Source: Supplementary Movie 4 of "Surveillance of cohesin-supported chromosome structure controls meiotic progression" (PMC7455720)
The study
The authors remove cohesin or synaptonemal complex (SC) proteins from germline nuclei of adult worms at chosen times, and test what these structures do in meiotic prophase once homologous chromosomes are fully synapsed.

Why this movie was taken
It is a zoomed view, described as one pachytene nucleus, cropped from a wider live film of the mid and late pachytene germline. The worm is mScarlet::syp-3; syp-2::AID; PLK-2::GFP and was kept on auxin for 2 h to degrade SYP-2, an SC central region protein. Green is PLK-2::GFP, a Polo-like kinase that in early prophase binds pairing-centre proteins at chromosome ends, on the nuclear envelope. Red is mScarlet::SYP-3, another SC central region protein. Single panel. The methods give Z-stacks 0.8 µm apart every 10 s for 7 min with a 60x lens for live imaging; whether the crop covers all of this is not stated. No clock or scale bar is visible in the two frames checked.

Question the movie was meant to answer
How is the PLK-2::GFP signal arranged in a pachytene nucleus after SYP-2 depletion, and does it change over time?

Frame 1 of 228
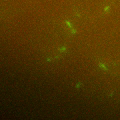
This is a germline nucleus in meiotic prophase, where each of six homologous chromosome pairs is normally held together along its length by the SC. From other work, pairing-centre proteins near one end of each chromosome recruit PLK-2 in early prophase. They connect through SUN-1/ZYG-12 in the nuclear envelope to cytoplasmic dynein, which moves the chromosomes during homolog search. After synapsis, PLK-2 normally leaves the pairing centres for stretches along synapsed chromosomes (PMC3591285), and movement slows. Removing SYP-2 from already synapsed nuclei asks whether the SC is needed to maintain that later state.

After 2 h on auxin, PLK-2 is concentrated in separate foci and short patches rather than long tracks. A very faint PLK-2::GFP haze outlines one nucleus, and a double patch and three smaller foci lie along the same side of its edge. The other patches fall outside this outline, in neighbouring nuclei. This edge position fits pairing centres on the envelope, with elongated patches perhaps grouped chromosome ends, although neither envelope nor pairing-centre proteins are marked and PLK-2 aggregates remain possible. mScarlet::SYP-3 forms no threads, and its haze is no stronger inside the nucleus than outside, as expected of out-of-focus light or autofluorescence after loss of assembled SC. One frame cannot show whether the patches move.

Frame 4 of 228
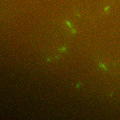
The PLK-2 patches show no change here: every focus, including the double patch and the faint ones, keeps its place, shape and relative brightness, and mScarlet::SYP-3 still forms no threads. This cannot be read as chromosome ends being held still, because even the background grain repeats, so these frames are one acquisition shown several times. Each acquisition fills six frames, giving 38 time points in all, about 10 s apart.

The arrangement of PLK-2 is therefore still known from a single moment. Whether the patches are pairing centres moved by dynein, or static aggregates or SC remnants, remains open until a new time point appears. From other work, most SUN-1 aggregates at chromosome ends in early prophase move at 40–160 nm/s (PMC2991264), so a 10 s step should be enough to reveal such movement.

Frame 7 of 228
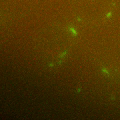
The PLK-2 patches are now rearranging relative to one another, as expected if they sit on mobile chromosome ends. This is a new time point, probably one 10 s step later. Nearly all the patches shift together in the same direction, which reads as drift of the whole nucleus, gonad or worm rather than chromosome movement.

Against that shared shift, the two parts of the double patch close up into one bright, short rod. The dimmer patch nearest to it becomes elongated and turns its long axis, while the others largely keep their spacing. Dynein pulling pairing centres together along the envelope would explain this, and PLK-2 patches can probably join without new recruitment. But patches at different depths could overlap in projection, and one step cannot show whether the union lasts.

mScarlet::SYP-3 still forms no threads, so SC remnants have no support here, though mobile PLK-2 aggregates are not excluded.

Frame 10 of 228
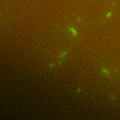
The PLK-2 patches show no change over this interval: the bright rod formed from the double patch, the elongated patch beside it and the fainter foci all keep their positions, shapes and relative brightness. The background grain repeats as well, so this is almost certainly the same acquisition shown again, not a pause in chromosome-end movement.

The rod's persistence therefore does not show that two PLK-2 patches have stably joined. If they are pairing centres pulled together by dynein, they could stay together or separate again at the next real time point; if they only overlapped in depth, they should come apart without any true contact. mScarlet::SYP-3 still forms no threads, but as a repeat this adds no independent evidence for SC loss.

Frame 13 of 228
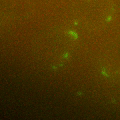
The PLK-2 patches mostly shift together at this new time point, with small departures inside the nucleus that fit mobile chromosome ends. The shared shift is probably tissue drift. Within the nucleus, the elongated patch shortens into a compact focus and moves partly across the drift, ending slightly closer to the rod, and the two faint foci beyond it close about a fifth of their gap. Dynein pulling separate pairing centres along the envelope would change these spacings, but changes this small could also come from rotation, depth or the change in shape. The small focus on the rod's other side also nears it, but it lies outside the faint nuclear outline, so this probably reflects two nuclei shifting against each other.

The rod bends into a longer, less intense arc without splitting, so its two parts have stayed close through a second real step. The arc may be several linked chromosome ends spreading along the curved envelope, with PLK-2 redistributed rather than lost. Lasting contact is still unproven in projection. mScarlet::SYP-3 again forms no threads, now as independent evidence against assembled SC.

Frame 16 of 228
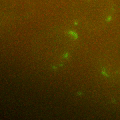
The PLK-2 patches show no change over this interval. The arc, the compact focus near it and the fainter foci keep the same positions and shapes, and the background grain repeats, so this is the last acquisition shown again rather than a pause in chromosome-end movement. It adds no evidence on whether the patches in the arc are physically joined or only overlap in projection, and none on SC loss.

The held view does allow a rough count. Only four patches lie on the faintly outlined nucleus: the arc, the compact focus and two faint foci. The remaining patches in the field lie outside it, in at least three neighbours. Six homolog pairs with paired pairing centres could give up to six sites, and complete separation up to twelve, so four patches give no sign that pairing centres have come apart and suggest that some patches hold several chromosome ends. From other work, wild-type nuclei in early prophase show about four moving SUN-1 aggregates at once (PMC2991264), a similar number. Sites outside the focal range may be missed.

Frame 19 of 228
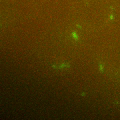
Inside the nucleus, one PLK-2 focus now moves far while its neighbours do not, the strongest sign so far of separate mobility. The compact focus that had been nearing the arc apparently reverses, travelling almost a quarter of the nuclear diameter in one step to join the two faint foci in a dim, uneven chain. If the nucleus is 4–5 µm across, that is about 1 µm in 10 s, within the speeds reported for SUN-1 aggregates in early prophase (PMC2991264). Neither drift nor rotation of a rigid nucleus fits, since the outermost faint focus hardly moves. Dynein pulling chromosome ends back and forth along the envelope would explain this. However, the focus was not followed between stacks, so it could instead have left the focal range as another entered.

The arc shortens into a brighter rod, supporting PLK-2 redistribution rather than loss. Its parts stay close, whereas the compact focus's approach was transient. The elongated patch across the field also shifts and turns more upright, but it sits on a neighbouring nucleus. mScarlet::SYP-3 still forms no threads.

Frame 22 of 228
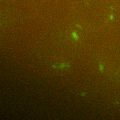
The PLK-2 patches show no change over this interval: on this nucleus the short rod and the dim chain, and on its neighbours the small focus beside the rod and the upright patch across the field, all keep their places, shapes and relative brightness. The background grain repeats too, so this is the last acquisition shown again, not chromosome ends pausing between dynein pulls.

The hold therefore cannot tell us whether the chain is a real association of PLK-2 patches or a chance alignment in projection. If the chain's members separate in different directions at the next real time point, independent movement would be better supported. mScarlet::SYP-3 still forms no threads, but a repeat adds no new evidence for SC loss.

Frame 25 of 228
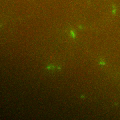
The PLK-2 chain stays together and tightens at this new time point, rather than scattering as independent movement of its members would predict. Its length shrinks by about a quarter, and its brightest part is now at one end, so its members may have changed order or depth, or be linked chromosome ends gathering on the envelope. The chain shifts sideways, while the rod moves slightly the same way against nearly still surroundings. Much of this is therefore probably the whole nucleus shifting slightly, and the step does not by itself show ends pulled in different directions. A different set of foci coming into focus could also resemble the same chain.

The rod stays intact, and its distance from the small neighbour is unchanged. The patch across the field does shift away and turn nearly crosswise, and the paired foci at the field's edge close up, so PLK-2 patches in the adjoining nuclei also rearrange. mScarlet::SYP-3 still forms no threads along any moving patch, which argues against SC fragments carrying PLK-2, though mobile aggregates remain possible.

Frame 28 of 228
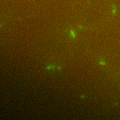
The PLK-2 patches show no change over this interval: the rod and the tightened chain on this nucleus, and the patches on its neighbours, all keep their places and shapes. The background grain repeats too, so this is the last acquisition still being shown, not chromosome ends stalling between dynein pulls.

The hold adds no evidence that the chain's members are linked. A chain that keeps its members over further real steps would support linked ends, whereas one that breaks up would favour a passing alignment.

A tiny mScarlet::SYP-3 speck lies near the chain but not on any PLK-2 patch. It could be a small SC protein aggregate, but a repeated acquisition also repeats its noise, so its persistence here means nothing.

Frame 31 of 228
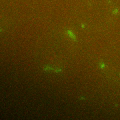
The PLK-2 patches move by smaller steps at this new time point, so the motion is uneven rather than steady, and the main change is in their shapes. The chain survives a further real step, which modestly supports linked ends. It stretches again, and its bright end fades to a more even, dim line, as if its members were being pulled apart while still associated, though a change in depth would also dim it. The rod tilts and lengthens, with one end tapering. Both could be grouped chromosome ends spreading along the envelope, or patches turning relative to the focal plane.

The rod and the small focus beside it move apart, but they belong to adjoining nuclei, so this does not show ends pulled separately within one. On another neighbour, the crosswise patch rounds up into a compact focus.

mScarlet::SYP-3 still forms no threads. The earlier speck is still faintly recognisable beside the chain, so a small SC protein aggregate cannot be excluded, but it carries no PLK-2 patch.

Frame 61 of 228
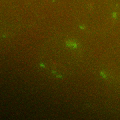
The PLK-2 patches keep moving over five real steps, about 50 s, with no sign of slowing. The chain behaves as a changing group rather than one stable structure: it breaks into a larger patch and two small foci, regathers into a tight curved cluster, dims, then ends as a brighter focus set apart from two faint ones along the nuclear edge. Chromosome ends meeting and parting along the envelope would explain this, though the dimming makes it uncertain that the separated focus is an original member.

The rod broadens into a diffuse patch, perhaps grouped ends spreading, or defocus. The rod and all members of the chain end up displaced the same way around the nucleus, by about 10° to 35°. Partial rotation of the whole nucleus therefore probably contributes, but the unequal amounts mean that the patches also moved apart. The nucleus shifts relative to its neighbours as well, which explains part of the rod's growing distance from the small focus outside it. The lowest focus, on another nucleus, fades, probably by defocus.

The faint PLK-2::GFP rim of the nucleus is clearest at the end, with the chain's remnants lying on it. mScarlet::SYP-3 forms no threads throughout.

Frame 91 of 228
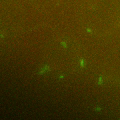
The PLK-2 patches are still exchanging partners, and the long-lived rod now comes apart. The diffuse patch it had become first gathers into a bright upright rod, so its broadening was reversible. It then divides into two touching patches, which over two more steps separate to almost two-thirds of the nuclear diameter. They run opposite ways around the nucleus while the foci on its far side hold their places, so neither drift nor rotation can explain it. PLK-2 stays on both, as expected if the rod held several pairing centres brought together and then pulled away separately by dynein. Having stayed together for about two minutes, these parts were more likely associated than overlapping by chance. Whether they belong to homologs losing their pairing after SC loss or to different chromosomes cannot be told without a chromosome-specific marker.

The separated focus and a faint neighbour regather into a broad patch, while another small focus remains apart. On neighbouring nuclei, one patch turns upright and the lowest focus reappears, supporting defocus rather than PLK-2 loss. mScarlet::SYP-3 shows no thread bridging the separating patches.

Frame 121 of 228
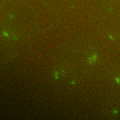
The PLK-2 patches keep meeting and parting over five real steps, about 50 s, and this time a new association forms. The dim, hooked patch and the bright rod, the two halves of the former rod, draw together again from almost two-thirds of the nuclear diameter, modestly at first and then in one large step, ending as a forked cluster. The rod had first moved away and then reversed. Their approach far exceeds the shared drift, so dynein pulling separate chromosome ends along the envelope fits better, with the uneven pace suggesting intermittent pulling. Contact is seen only in the last two steps, so overlap in depth remains possible.

Meanwhile the broad patch divides into two parts that stay close and change in relative brightness: the outer one ends brighter and upright, the inner one faint. The small focus nearby never joins. Such selectivity would be expected if pairing centres differ in linkage, but chance could explain it.

Drift brings a group of PLK-2 patches into the field's edge, well outside the nuclear outline, so they belong to another nucleus. mScarlet::SYP-3 forms no threads between joining or parting patches.

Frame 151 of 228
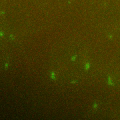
The PLK-2 association that formed last interval does not last, which fits chromosome ends that meet and part repeatedly after SYP-2 loss. The forked cluster first resolves into two adjoining patches, then over three steps these move apart to about two-fifths of the nuclear diameter, after which the gap stops growing. PLK-2 stays on both, probably as dynein pulls two groups of pairing centres in different directions. The dim one ends well inside the nuclear outline, either on the envelope above or below the focal plane or away from the envelope, which a projection cannot tell. Contact showed for only about four time points, far less than for the long-lived rod, so linkages may differ in stability or this meeting may have been overlap in depth.

The upright patch does the opposite: it loosens into several small foci, then gathers into a brighter, two-lobed patch, probably including its faint neighbour. The small focus beside it at first only follows the shared drift, then in the last two steps moves away along the nuclear edge and dims into a streak. mScarlet::SYP-3 still forms no threads between the parting patches.

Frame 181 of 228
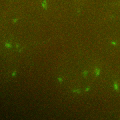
One PLK-2 group now splits and sends part of itself toward another patch, as expected if separate chromosome ends are pulled along the envelope. The small focus first jumps about a fifth of the nuclear diameter further along the edge in one step. Over the next steps the two-lobed patch tilts and stretches into a curved trail that follows the nuclear edge. It leaves a compact focus behind, which edges the other way, while the trailing part travels on and regathers beside the small focus. The gap between compact focus and trailing part opens to almost half the nuclear diameter. The passage through a drawn-out trail suggests several linked pairing centres being pulled apart, probably by dynein. The trail and the small focus do not merge.

The dim patch and the bright rod approach again, stay close for two steps, then back off partway, so meeting need not mean joining. On neighbouring nuclei, one hooked patch straightens into a rod, and the lowest focus moves beyond the shared drift and leaves the field, so its loss says nothing about PLK-2. mScarlet::SYP-3 shows no thread along the trail, which argues against an SC remnant stretching there.

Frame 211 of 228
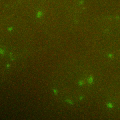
The PLK-2 patches on this nucleus are quieter over these 50 s: the compact focus, the trailing group, the small focus and the dim and bright patches keep their positions around the nuclear edge to within about 10° and mostly travel together. Movement of chromosome ends is therefore intermittent, with a period of little displacement after the last split. The trailing group still changes shape, resolving into two small foci and then regathering into a slanted streak, which supports the view that it contains several linked units. It does not join the small focus beside it. The dim patch stretches toward its bright neighbour, then rounds up without merging, their separation nearly unchanged.

The large displacements occur outside the nuclear outline. On one side a patch jumps ahead of the drift in a single step and rounds up from a rod. On the other a patch moves against the drift, mainly over two steps, closing roughly two-thirds of its gap to a faint pair. Such brief bursts on neighbouring nuclei fit intermittent dynein pulling, although changes in depth could contribute. mScarlet::SYP-3 forms no threads, near six minutes into the recording.

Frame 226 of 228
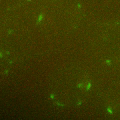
The trailing PLK-2 group now reverses, as expected if chromosome ends are pulled back and forth along the envelope. In the first of two real steps it spreads but stays beside the small focus. In the second it jumps about its own length away along the nuclear edge, mostly across the shared drift, so that its gap to the compact focus it left earlier is now more than a third smaller. The small focus follows the drift, so the two were neighbours rather than firmly joined. Contact with the compact focus is not seen. The dim patch and the bright one keep their spacing, the bright one lengthening.

On neighbouring nuclei, a large round PLK-2 patch narrows into a bright rod, a faint pair separates, and some patches dim. Linked pairing centres may be regrouping or turning, but a focus change is plausible.

PLK-2 therefore remains in discrete, mobile patches to nearly the end, with no mScarlet::SYP-3 threads. This fits pairing-centre retention or return after SYP-2 loss, but proving cause needs untreated nuclei, and dynein's role was not tested here.

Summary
In normal pachytene nuclei, PLK-2 leaves the pairing centres for synapsed chromosomes (PMC3591285), and chromosome movement slows. Here, after 2 h of SYP-2 depletion, PLK-2 sits in separate foci, rods and patches, and mScarlet::SYP-3 forms no threads. A faint PLK-2::GFP rim outlines one nucleus, which carries about four or five patches at a time, mostly along its edge; the others belong to neighbouring nuclei. The patches are probably pairing centres attached through the envelope to dynein, although none of these parts is marked.

The recording shows 38 time points, roughly 6 to 7 min. Beneath shared drift, PLK-2 patches move separately. A double patch closes into a rod within about 10 s, stays together for about two minutes, then divides; its halves run opposite ways around the nucleus by about 2.5 min. They meet again as a forked cluster near 3.3 min and part by about 4 min. Near 5 min a two-lobed patch stretches into a trail and leaves a focus behind; after a quieter minute the trailing part jumps back toward it near 6 min.

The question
The movie answers this largely. It shows PLK-2::GFP in discrete patches rather than along chromosome-length tracks (frames 1 and 226). Their arrangement changes: patches on one nucleus join, split and shift relative to one another (frames 1–7, 19, 61–91, 121–151, 181 and 226), with little displacement around frames 181–211. Some shared movement is drift, and partial nuclear rotation probably contributes (frames 31–61). Frames 4, 10, 16, 22 and 28 are repeated acquisitions and show nothing about pauses.

The movie cannot show that patches are pairing centres or are moved by dynein, and edge position in projection only suggests the envelope. It has no untreated nuclei. In the study's untreated companion film, every pachytene nucleus has SYP-3 threads and PLK-2 is mostly a weak nuclear signal, so SYP-2 loss is a likely cause. From other work, lasting failure of synapsis in syp-2 mutants also keeps SUN-1 aggregates at chromosome ends into late prophase (PMC3591285), and inactivation of CHK-2, the kinase that primes PLK-2 recruitment to pairing centres, is reported to be reversible through mid-pachytene (PMC9998088). A return to the early state is therefore plausible.

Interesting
1. PLK-2 associations last for different times: about two minutes for the rod, about 40 s for the forked cluster, while some neighbours never join. In syp-2 mutants, half of SUN-1 aggregate contacts lasted under a minute and about a fifth over three minutes (PMC2991264), so this spread is not unusual. Lasting ones may be homologs still linked, perhaps by crossover intermediates. Confidence is low, since depth overlap and chance could contribute. Chromosome-specific pairing-centre markers, with and without crossover formation, would test this.

2. PLK-2 patches move in bursts, with single large steps and reversals between quieter periods. Dynein may pull intermittently, or chromosomes may resist and recoil. Unevenness is fairly certain; its cause is not. Faster three-dimensional imaging with an envelope marker and acute dynein depletion would help.

3. PLK-2 patches switch among rods, arcs, trails and compact foci, while the summed patch signal of this nucleus varies by only about a tenth, without clear trend. Several linked units sharing a roughly conserved amount of PLK-2 would explain this. Confidence is moderate, because focus also alters brightness. Co-imaging a pairing-centre protein, measuring total intensity in three dimensions and photobleaching one patch would distinguish redistribution from PLK-2 exchange.

